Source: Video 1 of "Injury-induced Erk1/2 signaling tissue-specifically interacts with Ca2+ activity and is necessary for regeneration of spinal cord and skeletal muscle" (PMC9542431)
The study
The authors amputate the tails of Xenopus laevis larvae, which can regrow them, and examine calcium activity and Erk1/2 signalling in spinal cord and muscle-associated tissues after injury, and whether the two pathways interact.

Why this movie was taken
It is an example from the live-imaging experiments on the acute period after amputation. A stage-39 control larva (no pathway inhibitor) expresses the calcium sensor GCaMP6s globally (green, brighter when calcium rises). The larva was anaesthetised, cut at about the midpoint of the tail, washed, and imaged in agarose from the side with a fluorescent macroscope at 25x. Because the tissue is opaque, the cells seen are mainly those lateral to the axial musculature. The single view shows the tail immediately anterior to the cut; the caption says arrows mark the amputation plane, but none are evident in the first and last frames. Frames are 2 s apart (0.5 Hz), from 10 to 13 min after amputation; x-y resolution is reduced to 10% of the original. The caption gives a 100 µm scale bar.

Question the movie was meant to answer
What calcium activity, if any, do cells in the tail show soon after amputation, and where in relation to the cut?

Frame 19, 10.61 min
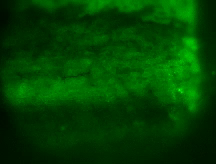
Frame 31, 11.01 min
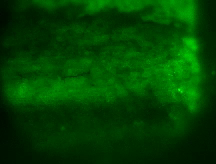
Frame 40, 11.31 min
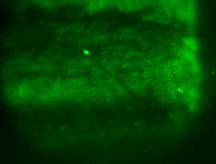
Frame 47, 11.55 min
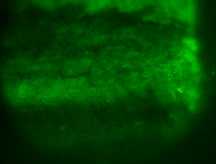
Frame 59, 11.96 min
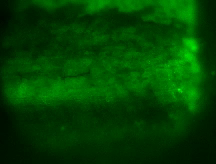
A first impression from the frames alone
Isolated, very strong calcium flash far from the wound. Frames: a cell indistinguishable from its surroundings appears at 11.28, reaches nearly three times baseline at 11.31 and loses about 90% of the rise in about 6 s, in place and with no neighbour following. It is much larger than any other event and does not visibly recur. Knowledge: such recovery needs working clearance, so the cell is not torn. Inference: a special cell class (multiciliated or other specialised skin cell, sensory cell, muscle-associated cell) or a cell responding to a diffusing damage signal.

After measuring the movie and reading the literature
One bright calcium flash far from the wound
One cell about half a millimetre from a freshly cut tadpole tail gave an unusually bright calcium pulse of about 10 seconds, and the paper's own figure very probably outlines this same cell among many active ones, so only its size is unexplained.

Limits first: this is one event in one cell of one larva. No sham or uncut movie is available, no marker identifies the cell, and no test here can show that the cut caused this transient.

The flash is real. A patch about 20 um across, on the dorsal flank roughly half a millimetre in front of the cut, jumps at frame 39, peaks at frame 40 at 2.8 times baseline and loses 88% of the rise in about 6 s. It stays in place and keeps its shape. Rings around it show no following rise, and the image does not drift. It is the largest of 81 separate candidate sites, with a smoothed rise of 123 grey levels against 26.5 for the next. Its decay, 3.1 s, is ordinary: eight other large events span 2.6-6.0 s. Near-complete recovery argues against a torn cell, as the first reader said.

The paper very probably already counts this cell. Nineteen of 22 strong candidate sites away from the cut lie within two pixels of an outline in the after-cut panel of Fig. 6A, against 6% on average for shifted positions. The flash itself is half a pixel from an outline, coloured for about four transients in 15 min. Against this, weak candidates mostly do not match (31 of 54 in the same area, 33 of 81 overall), and I read the outlines by eye. If the match holds, the lack of recurrence only reflects a three-minute clip.

Before the cut, no outline lies within eight pixels of the site under four trial alignments, one of them poor. The cell was probably not scored as active then. That fits an injury response, but many cells are active both before and after, and sham tails show transients too.

The distance is also reported: activity rises similarly across 800 um. An isolated distant flash is what that predicts.

What is left is the amplitude. Transients were counted by threshold, not by size. Brightness could reflect uneven sensor expression, a superficial position or a larger calcium rise. A special cell class is untested; single-cell bursts are known in Xenopus multiciliated cells of earlier embryos. Video 3 shows no comparable single outlier, and the drifting tail in Video 2 prevents a fair count.

The observation stands, the population-level injury response is the paper's, and cause, cell type and amplitude remain open for this cell.

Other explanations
1. Distinct cell class (multiciliated or other skin, sensory, myeloid): about 25%, can overlap with the main explanation. For: amplitude outlier, 1 of 81 sites; PMC11942550 shows single-cell bursts in Xenopus multiciliated cells. Against: those are stage 21-22 embryos; kinetics here are ordinary; no marker or second such cell.
2. Baseline activity unrelated to the cut: about 30%. For: uncut and sham tails also show transients (Fig. 6A, C), and many cells active before the cut are also active after (9-11 of 14). Against: no outline for this cell in the 15 min before; one larva.
3. Diffusing damage signal as the specific trigger: about 15%. For: activity rises across 800 um. Against: no wave or neighbour response in this clip. No purinergic block was done in the paper's passages read.
4. Debris, hot pixel or spliced frame: under 2%. Fixed shape, graded time course, no drift.
5. Muscle contraction: under 2%. No displacement and no widespread brightening.
6. Torn or dying cell: under 3%. Signal returns to within about 1.3 grey levels of its earlier level.

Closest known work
PMC9542431 (source, opened): nearest. Same event population, distance independence, and very probably this cell outlined. Left over: one cell's amplitude, about 4.6 times the next largest rise.
PMC11942550 (opened, passages): stochastic single-cell GCaMP6s bursts in Xenopus epidermal multiciliated cells. Differs: stage 21-22, no injury.
PMC8137141 (opened, passages): same-field Xenopus tail regeneration; no calcium imaging in the matched passages. It cites Tu and Borodinsky 2014, not found or read.
PMC3629559 (abstract only): Drosophila wound calcium flash that spreads as a wave through gap junctions near the wound. Differs: immediate and spreading.
PMC13206805 (abstract only): repeated macrophage calcium transients after wounding in fish. Differs: recruited immune cells.

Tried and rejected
Drift, splice, hot-pixel and saturation checks: no artefact, peak near the top of the scale. Ring-like look in the brightened view: weak red/blue signal around a near-saturated green core. Spread to neighbours: none. Distinct kinetics: none. Before-cut outline at the site: none under four alignments, one of them poor. My first figure match used 20 hand-picked events; the unselected rerun weakened it for faint candidates and kept it for strong ones. My earlier statement that the Video 2 flash is in place is withdrawn, because that tail moves.

